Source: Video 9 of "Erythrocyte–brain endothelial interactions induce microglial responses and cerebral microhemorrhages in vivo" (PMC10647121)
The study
The authors treat mouse red blood cells (RBC) with the oxidant tert-butylhydroperoxide (t-BHP) to age them artificially, or with PBS as control, label them with a red dye and inject them intravenously into adult male Tie2-GFP mice. They then study how the cells interact with brain vessels, through a cranial window over the somatosensory cortex and in brain sections.

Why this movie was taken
It is an in vivo two-photon recording, under isoflurane, from a mouse given t-BHP-treated RBC. Green is GFP in endothelial cells (vessel walls); red is PKH26 on the injected RBC, so the mouse's own RBC are not labelled. Single panel; the field includes one large blood vessel (the wide band at right) and nearby capillaries. High-resolution recordings were made at 32 frames/s for 3–5 min, but the interval between the 80 frames of this file, the time after injection and the scale are not stated. No clock or scale bar is printed.

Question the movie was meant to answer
How do injected t-BHP-treated RBC behave over time in a large brain vessel and in the capillaries near it?

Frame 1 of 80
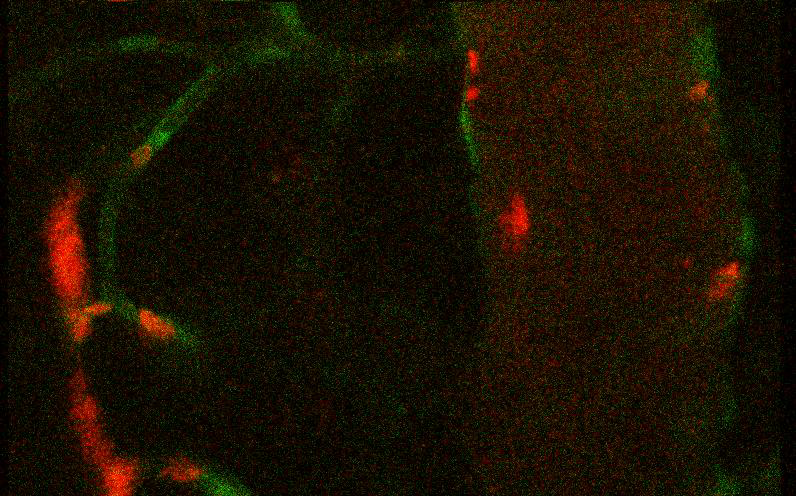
This is a living cortical vascular bed, in which a large vessel and nearby branching capillaries carry blood through a continuous endothelium, marked here by Tie2-driven GFP. Healthy red cells adhere to endothelium very little: they fold through capillaries narrower than themselves, with at most brief stalls, and fast flow in large vessels sweeps them along. In other work, t-BHP stiffens red cells [PMC11820542] and exposes phosphatidylserine, which favours binding to brain endothelial cells [PMC8365766]. The movie tests whether such cells still circulate freely or lodge, in vessels of both sizes.

Already, PKH26-labelled cells or clusters lie against the endothelium on both sides of the large vessel, while another bright clump appears within its lumen, perhaps against the wall above or below the focal plane. The faint haze filling this lumen is present in both channels, so it may come from shed dye, autofluorescence or out-of-focus endothelium. In the capillary bed, single labelled bodies sit inside GFP-lined segments, and long, nearly continuous PKH26 columns occupy one branch. They are far longer than a single red cell and, in the upper column, about one and a half times as wide as the capillary beside it, which suggests many packed cells. The mouse's own red cells are invisible, so dark lumen is not empty lumen. One frame cannot separate arrest from slow transit; cells that hold position in later frames would indicate adhesion or plugging.

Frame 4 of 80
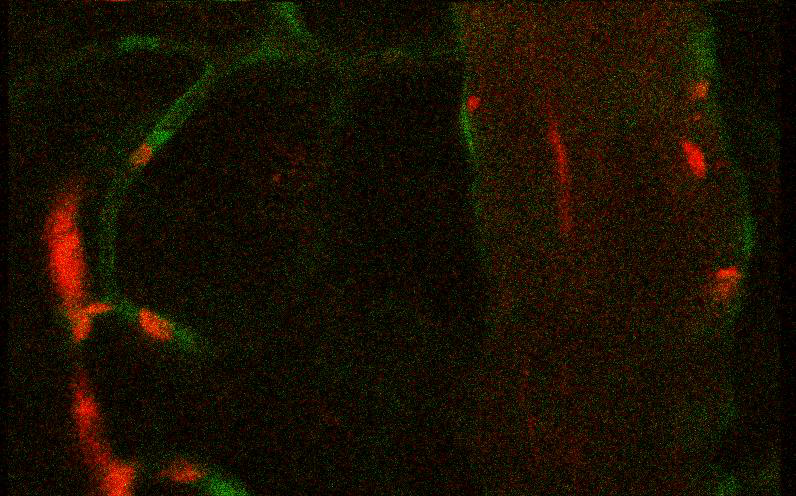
The large vessel is still flowing briskly, and its labelled red cells now separate into passing and held populations. The luminal clump was gone one frame later, and other PKH26 bodies appeared and vanished at new positions, so the earlier idea that it was held on an out-of-plane wall looks wrong. The long mid-lumen streak is probably a fast cell smeared along the flow during scanning.

Against this flow, three cells or clusters stay at the endothelium. The upper one on the far wall is fixed. The lower one keeps its place but changes outline, as if tethered and swivelling under shear. The cell on the capillary-side wall creeps slightly along the endothelium, suggesting weak, renewing contacts, while its neighbour was lost at once, either detached or merely passing. A newly bright body near the far wall is untested.

Every capillary body and both packed columns hold position, favouring arrest there, by stiffness, adhesion or both; native-cell or plasma flow past them remains unseen.

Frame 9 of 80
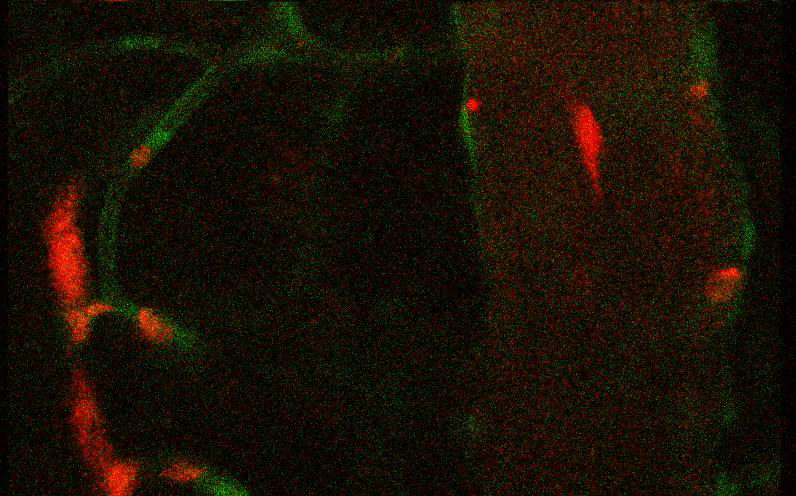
The large vessel keeps sorting its labelled cells into two groups: those carried by flow and a small set held at the endothelium. The body near the far wall that was untested is gone one frame later, so being close to the wall is not enough for capture. Only faint traces cross the lumen until a bright, tapered body appears midstream in the current frame alone. It is probably a passing cell or small aggregate, with its length exaggerated by motion during the scan.

The three wall-bound cells or clusters survive this flow. The lower one on the far wall keeps a bright portion beside the endothelium while its dimmer lumenward part changes shape, which fits anchoring at one side with the rest rocking under shear. The cell on the capillary-side wall barely moves, having crept most of its own diameter over the first four frames. It has paused, but whether it is firmly attached or held by a contact that will fail is untested.

The capillary bodies and packed columns remain in place, strengthening the case for arrest, though stiffness and adhesion still cannot be separated.

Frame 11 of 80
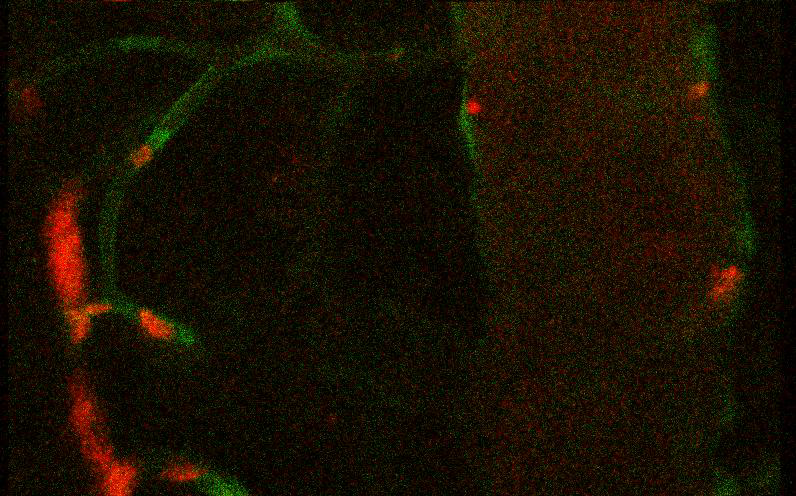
Flow in the large vessel swept the tapered midstream body out of view within one frame, confirming it as a passing cell or aggregate; only faint traces followed it. The three wall-bound cells or clusters stayed put, so their attachments are still withstanding this shear.

The lower one on the far wall keeps reshaping while anchored: its bright cap and dim lumenward part give way to a rim around a darker centre, then to a narrower, notched form. PKH26 sits in membranes, so this could be one tethered cell turning to show its rim, or a small cluster whose members shift against each other.

In the capillary bed, the lodged bodies and packed columns do not advance. A dim PKH26 body newly appears where the thin upper capillary leaves the field. If it is a cell in transit, that branch is still perfused, but one frame cannot exclude a shift in focus.

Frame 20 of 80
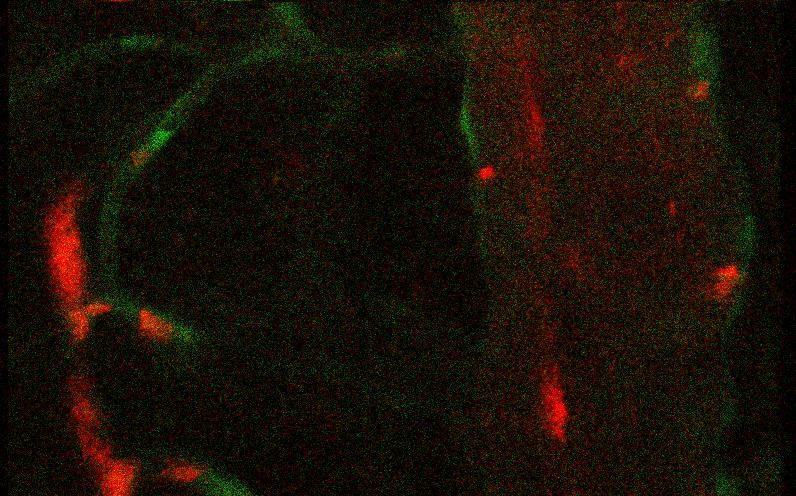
The red cell on the capillary-side wall is now translocating along the endothelium. After its pause it covers five or six of its own diameters, always in the same direction, in uneven steps of up to about one diameter, while free cells pass within a single frame. Its contacts probably break and re-form under shear, allowing rolling or sliding, presumably downstream. A leukocyte carrying PKH26 after taking up a labelled cell could look similar, but this body is only a little over half as wide as a labelled cell crossing a neighbouring capillary, so that is less likely unless only engulfed dye is visible.

The two attachments on the far wall still hold, so binding strength differs among cells or wall sites. The lower one again rocks around its fixed bright part. Midstream, elongated bodies appear and are swept away, and several labelled cells or fragments now pass together, so the lumen remains open.

The thin upper segment leading to the large vessel is probably perfused and drains toward it. A bright, compact cell lies in the segment at frame 16; one frame later a similar body, drawn out, lies nearly five of its diameters farther on at the large vessel's edge, and then it is gone. The dim body in the thin upper capillary also vanished within a frame, favouring transit. Elsewhere, the lodged bodies and packed columns have not advanced, so arrest is selective within this bed.

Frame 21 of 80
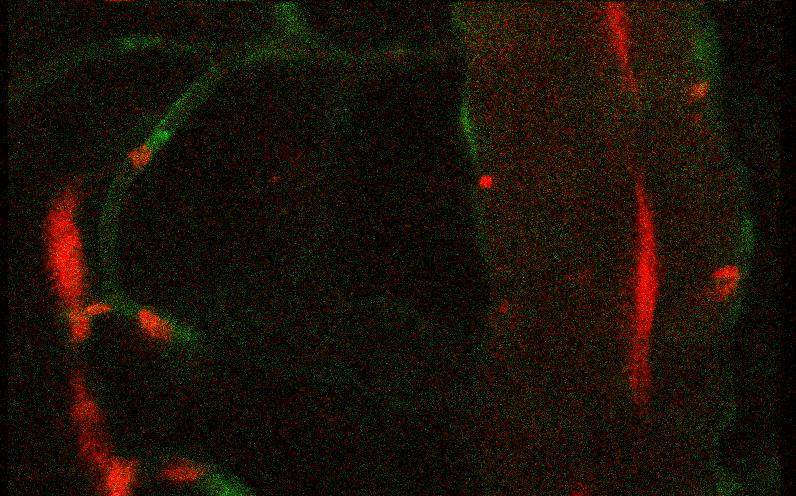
Flow in the large vessel has replaced its free labelled population within one frame: the earlier midstream bodies are gone, and a much longer PKH26 streak, with a second one upstream or downstream of it, now occupies a streamline nearer the far wall. Neither is likely to be one stretched red cell. A fast cell or a loose train of cells smeared during scanning is more plausible, and an aggregate cannot be excluded.

Close by, the cell on the capillary-side wall takes another small step in the same direction and looks compact and round, supporting slow rolling or sliding on short-lived bonds. The lower far-wall attachment keeps its place while its outline opens into a hook around a darker centre, so it still pivots under shear. A faint body near the capillary-side wall is new and untested.

The capillary bodies and packed columns have not advanced, so fast transit, slow translocation and arrest coexist here.

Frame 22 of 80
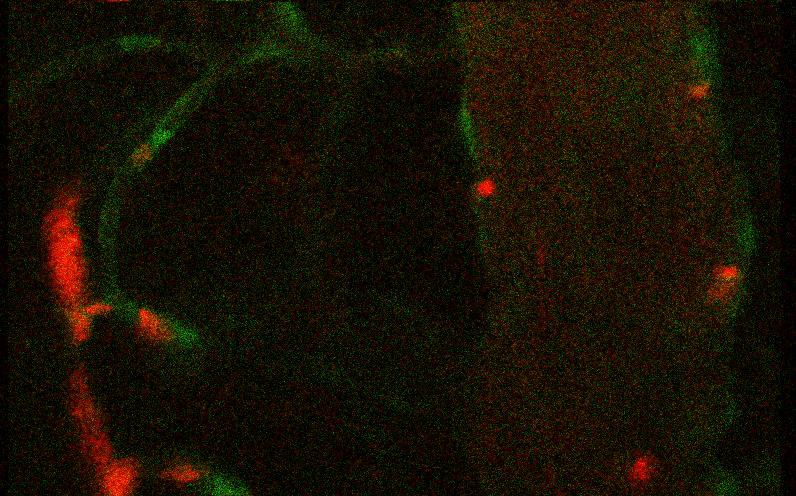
Flow in the large vessel clears both long PKH26 streaks within one frame, so neither was anchored. A compact, round body now lies farther along the same streamline, in the direction the wall cell has been creeping. It could be a new cell or a remnant of the streak's load. If it is moving at a similar speed, its short outline means scan smear alone does not explain the long streak, so a train or aggregate gains some support. Pulsing flow, or a slower cell near an out-of-plane wall, could also explain it.

The faint body near the capillary-side wall is gone, so it was not captured. Its bright, round neighbour takes another small step the same way, which fits continued rolling or sliding. The lower far-wall attachment closes its hook back into a bright cap with a dim tail, rocking reversibly about one anchor.

The packed columns and capillary bodies stay lodged. The one in the curved capillary dims without leaving, as it has done from frame to frame before, while the columns keep their brightness. A focus change should affect its neighbours too, so this cell is more likely turning or wobbling in place.

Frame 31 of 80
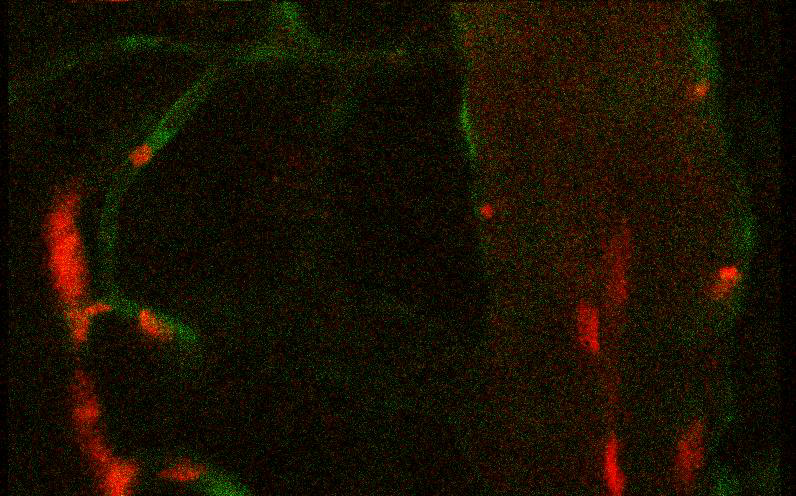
The large vessel delivers labelled cells singly or a few at a time. The round body was gone within one frame; a compact body, a long bright streak and one broad, tailed body then crossed, separated by nearly empty frames, and several elongated bodies now share the lumen on separate streamlines. Sparse labelled cells arriving by chance would give such gaps. Motion smear along the flow would not readily make the broad body several times wider than the compact wall cell, so it was probably a loose aggregate, or cells blurred by depth.

The cell on the capillary-side wall keeps translocating the same way, but unevenly: it covered most of the distance early, then alternated near-stops with one larger step. This stop-and-go fits bonds of varying lifetime under shear. It now looks smaller and dimmer, perhaps from turning or leaving focus. Both far-wall attachments hold, the lower one still rocking about its bright cap.

In the capillaries, the lodged bodies and packed columns do not advance. The body in the curved segment has flickered and is bright again in place, while the columns stay steady, which supports turning or wobbling rather than loss. The lower column shows bead-like bodies, consistent with several packed cells.

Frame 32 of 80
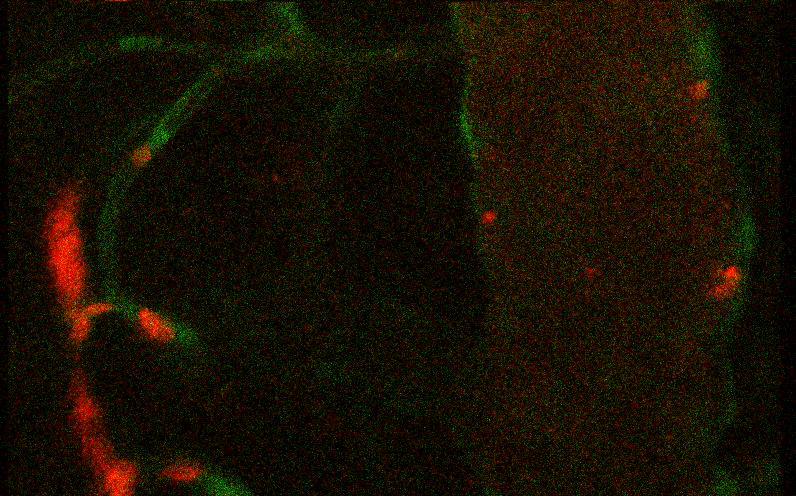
Flow in the large vessel has cleared every elongated body from the lumen within one frame, leaving only a faint midstream spot. None of them was captured. An empty frame after a crowded one needs no pulsed delivery, because sparse labelled cells arriving at random would also give it.

The cell on the capillary-side wall takes another small step in the same direction, so its near-stop was a pause rather than permanent arrest. That fits bonds that fail and re-form under shear, although a single step cannot tell rolling from sliding. Both far-wall attachments hold; the lower one's dim lumenward part becomes brighter and more compact beside its fixed cap, as expected of a tethered cell or small cluster still rocking.

In the capillaries, the packed columns and lodged bodies stay put. PKH26 at the branch point still traces a thin arc around the bend, possibly a deformed cell wedged there. The body in the curved capillary dims again, but the arc, the columns and the endothelial GFP beside it hardly change. Turning or wobbling in place therefore explains the dimming better than a focus shift.

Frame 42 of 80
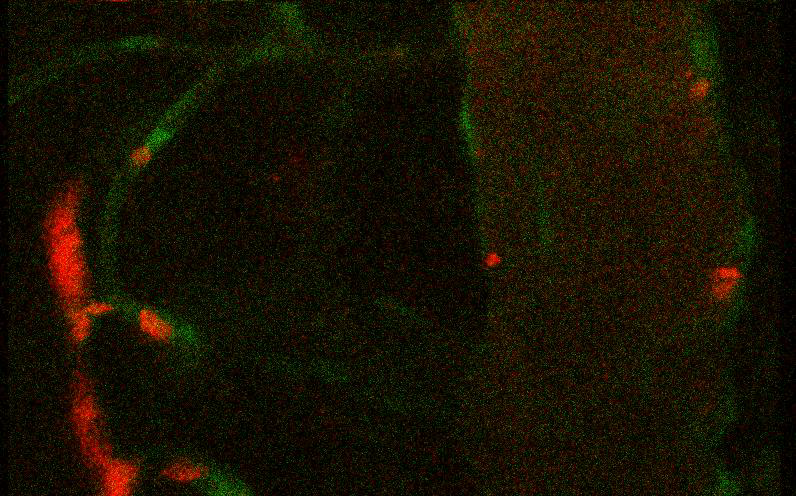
The cell on the capillary-side wall is now translocating more steadily, while the flow around it still carries free cells through. It covers about three of its own diameters in one direction, in every step keeping to the curve of the endothelium, where a free cell would cross the field almost at once. Its slow travel therefore probably depends on bonds that break and re-form under shear, though rolling and sliding remain indistinguishable. It is bright and compact again, so its earlier shrinkage was turning or focus, not loss of material.

Elongated bodies came and went in the lumen. One bright body passed close to the upper far-wall attachment without being captured, showing again that proximity is not enough. Both far-wall attachments hold, and the lower one still rocks about its cap. A faint GFP streak in the lumen is new and could be focus on another wall.

The packed columns and lodged capillary bodies have not advanced, so arrest there persists.

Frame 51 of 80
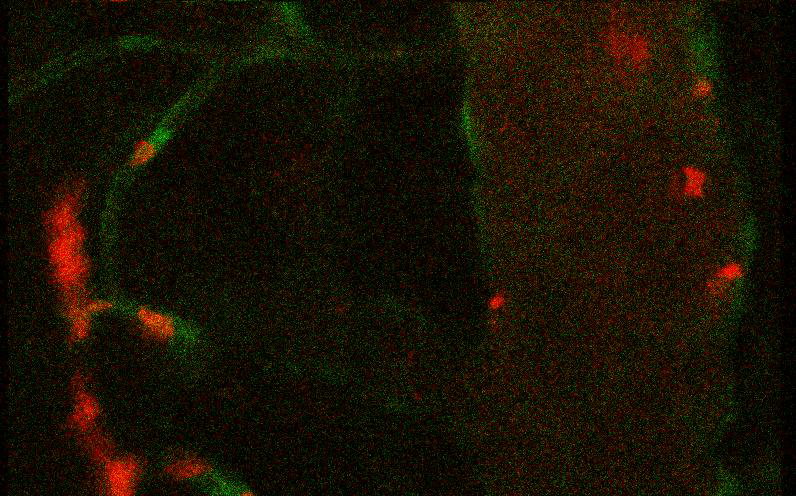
The cell on the capillary-side wall keeps translocating the same way, nearly three of its own diameters over this interval, but the steady travel I described at frame 42 did not last. It slowed soon after, then sped up again while staying against the endothelium, which fits bonds that fail and re-form at an uneven rate. Local shear or the endothelial surface could also set its pace, and rolling still cannot be told from sliding.

Mostly faint traces crossed the lumen until a diffuse body and a compact, notched one appeared together in the current frame. The compact body lies between the two far-wall attachments but away from the endothelium, so its capture is untested. Both attachments hold, the lower one still rocking about its cap.

A small PKH26 body appeared near the capillary fork for one frame, probably a cell in transit, supporting continued perfusion there. The lodged bodies and packed columns show no net advance. In the current frame, the whole bed shifts together by about a tenth of a cell diameter and the columns and branch-point arc dim together. This is a real movement of the tissue or focal plane, not cells advancing.

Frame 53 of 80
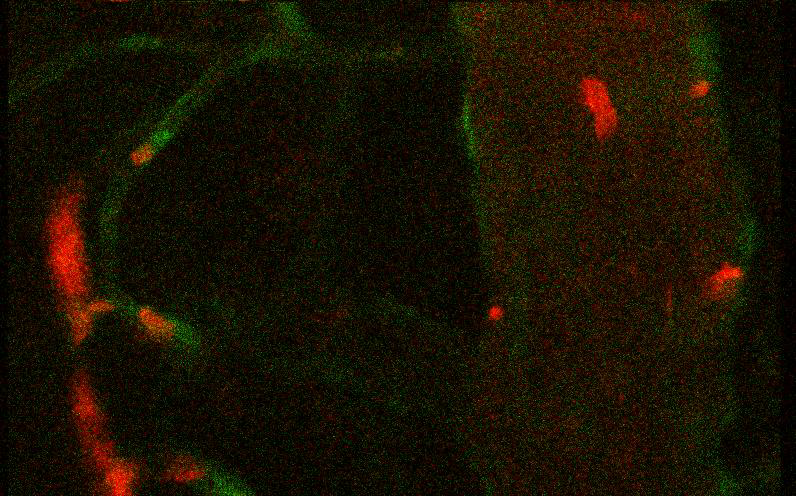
The cell on the capillary-side wall is moving along the endothelium by holding and then slipping. It first stayed almost in place with a slightly drawn-out, tilted outline, then advanced by somewhat less than its own diameter in the usual direction and rounded up. A small shift of the whole bed, which partly reverses over the same frames, accounts for only a minor part of this step. The cell may have been pulled by flow against a short-lived bond that then gave way, but turning, or tissue movement during the scan, would also change its outline. Two steps cannot separate rolling from sliding.

Flow in the large vessel swept away both the diffuse body and the compact, notched one within one frame, so the notched body was not captured despite lying between two occupied wall sites. After one frame of faint traces, a bright midstream body appeared with two offset parts, perhaps two cells travelling together or one smeared during scanning. Both far-wall attachments hold, the lower one still reshaping beside its fixed cap. The upper one brightens in place as the bed settles, so a slight change of focal plane is likely.

The packed columns and lodged capillary bodies show no net advance.

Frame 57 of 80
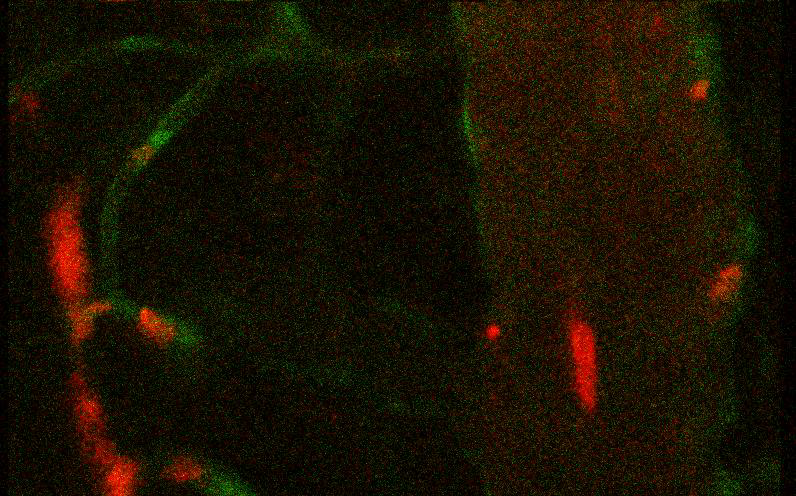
The cell on the capillary-side wall keeps translocating in its usual direction. Three clear steps of roughly a third to half its diameter were followed by almost none, so it has paused again while staying compact against the endothelium. The large vessel still carries free cells: two dim bodies crossed in separate frames, and a long PKH26 body with a fading tail now appears midstream, probably one or more fast cells smeared during scanning.

Both far-wall attachments hold, but the lower one's bright cap has dimmed to match its lumenward part, leaving a narrower oblique body. It probably turned on its anchor; its position argues against detachment.

A PKH26 body reappears, in this frame only, where the thin upper capillary leaves the field. The bed as a whole neither shifts nor changes brightness, so a focus change is unlikely to have revealed a stationary cell. A cell passing along that branch or an overlapping one fits better. The lodged body in the curved capillary dims again as part of its frame-to-frame flicker, while the packed columns and other lodged bodies have not advanced.

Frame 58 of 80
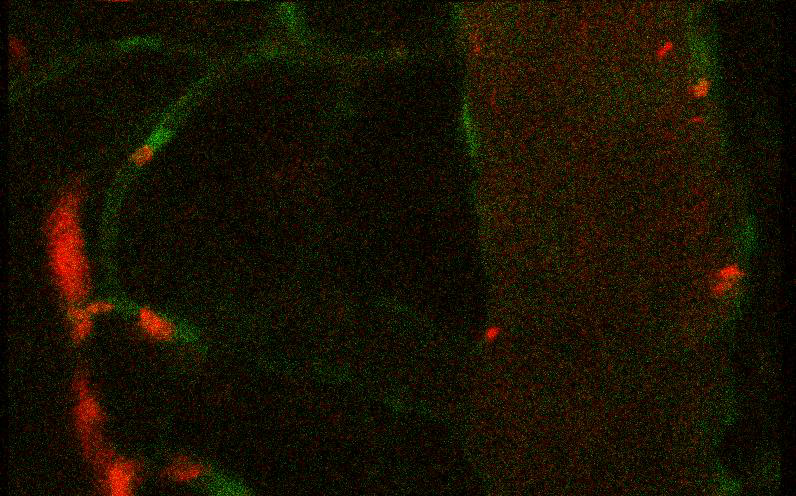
Flow in the large vessel clears the long PKH26 body within one frame, so it was free, while the cell on the capillary-side wall barely advances and extends its pause. That cell goes from round to slightly drawn out and tilted, as it did before its slip at frame 53. This may be a cell strained against a holding bond, though turning would look similar.

Both far-wall attachments hold. The lower one's bright cap returns, with a second bar beside it across a dark gap, so its dimming was not detachment; it could be one tethered cell showing its rim or two adjoining cells. A small oblique body appears near the upper attachment, its capture untested.

Beside the thin upper capillary, the dim body is gone from its place and another lies across the endothelial line. This favours moving cells over one stationary cell, perhaps in an overlapping vessel. The packed columns and other lodged bodies do not advance.

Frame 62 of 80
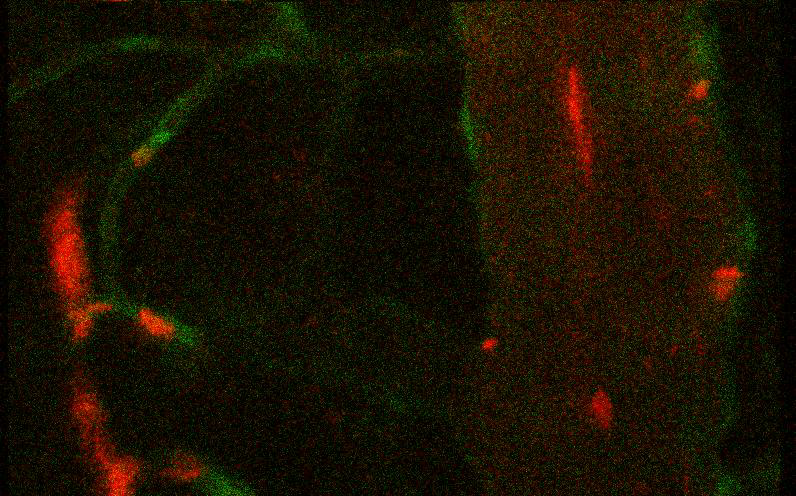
The cell on the capillary-side wall is still translocating in fits and starts: it hardly moved at first, then in the last frame took a step of roughly a third of its diameter in the usual direction. It was round while nearly stationary and became drawn out and tilted with the step, the reverse of frame 53, so its outline is not a reliable sign of strain on a holding bond and may only show turning.

Flow swept away the oblique body near the upper attachment within one frame, so it was not captured. After faint traces, a long bright streak and a compact body now share the lumen; unless they differ in speed, scan smear alone cannot explain the streak, again favouring a train of cells.

Both far-wall attachments hold; the lower one's paired bars merge, then re-form a cap with a lumenward part. The packed columns and lodged capillary bodies have not advanced, while the dim body beside the thin upper capillary vanished at once, consistent with transit.

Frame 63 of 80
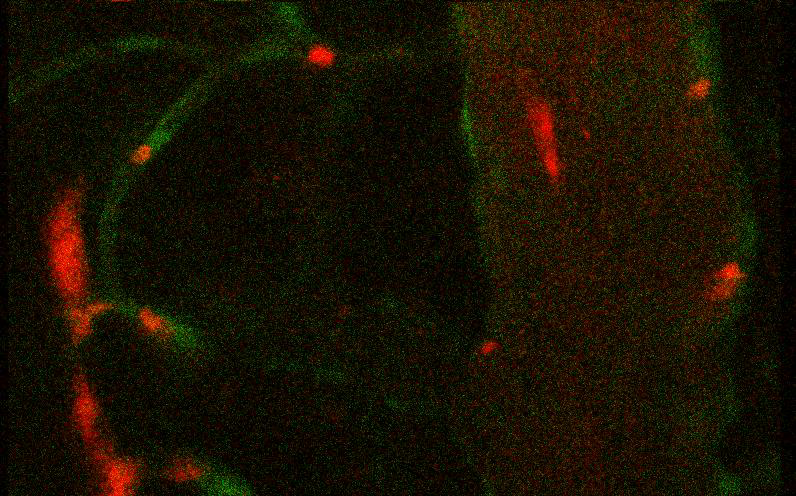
The upper capillary network has probably just received a labelled cell. A bright, compact PKH26 body, absent one frame earlier, now sits where the capillary branches meet near the thin segment running toward the large vessel. Its sudden arrival beside largely unchanged endothelial GFP favours delivery by flow over a focus shift, which would support perfusion of this junction. Whether it is passing, pausing at the fork or lodging is untested.

In the large vessel, flow has removed the long streak and the compact body. A shorter, broader, tapered body now lies nearer the capillary-side wall, more likely a new cell or small cluster than the old streak displaced. The cell on that wall shifts by only about a quarter of its diameter, so slow translocation continues.

Both far-wall attachments hold; the lower one's cap and lumenward part merge into an oblique body, again rocking in place. The packed columns and lodged capillary bodies dim or narrow in places without advancing, which fits turning or focus rather than release.

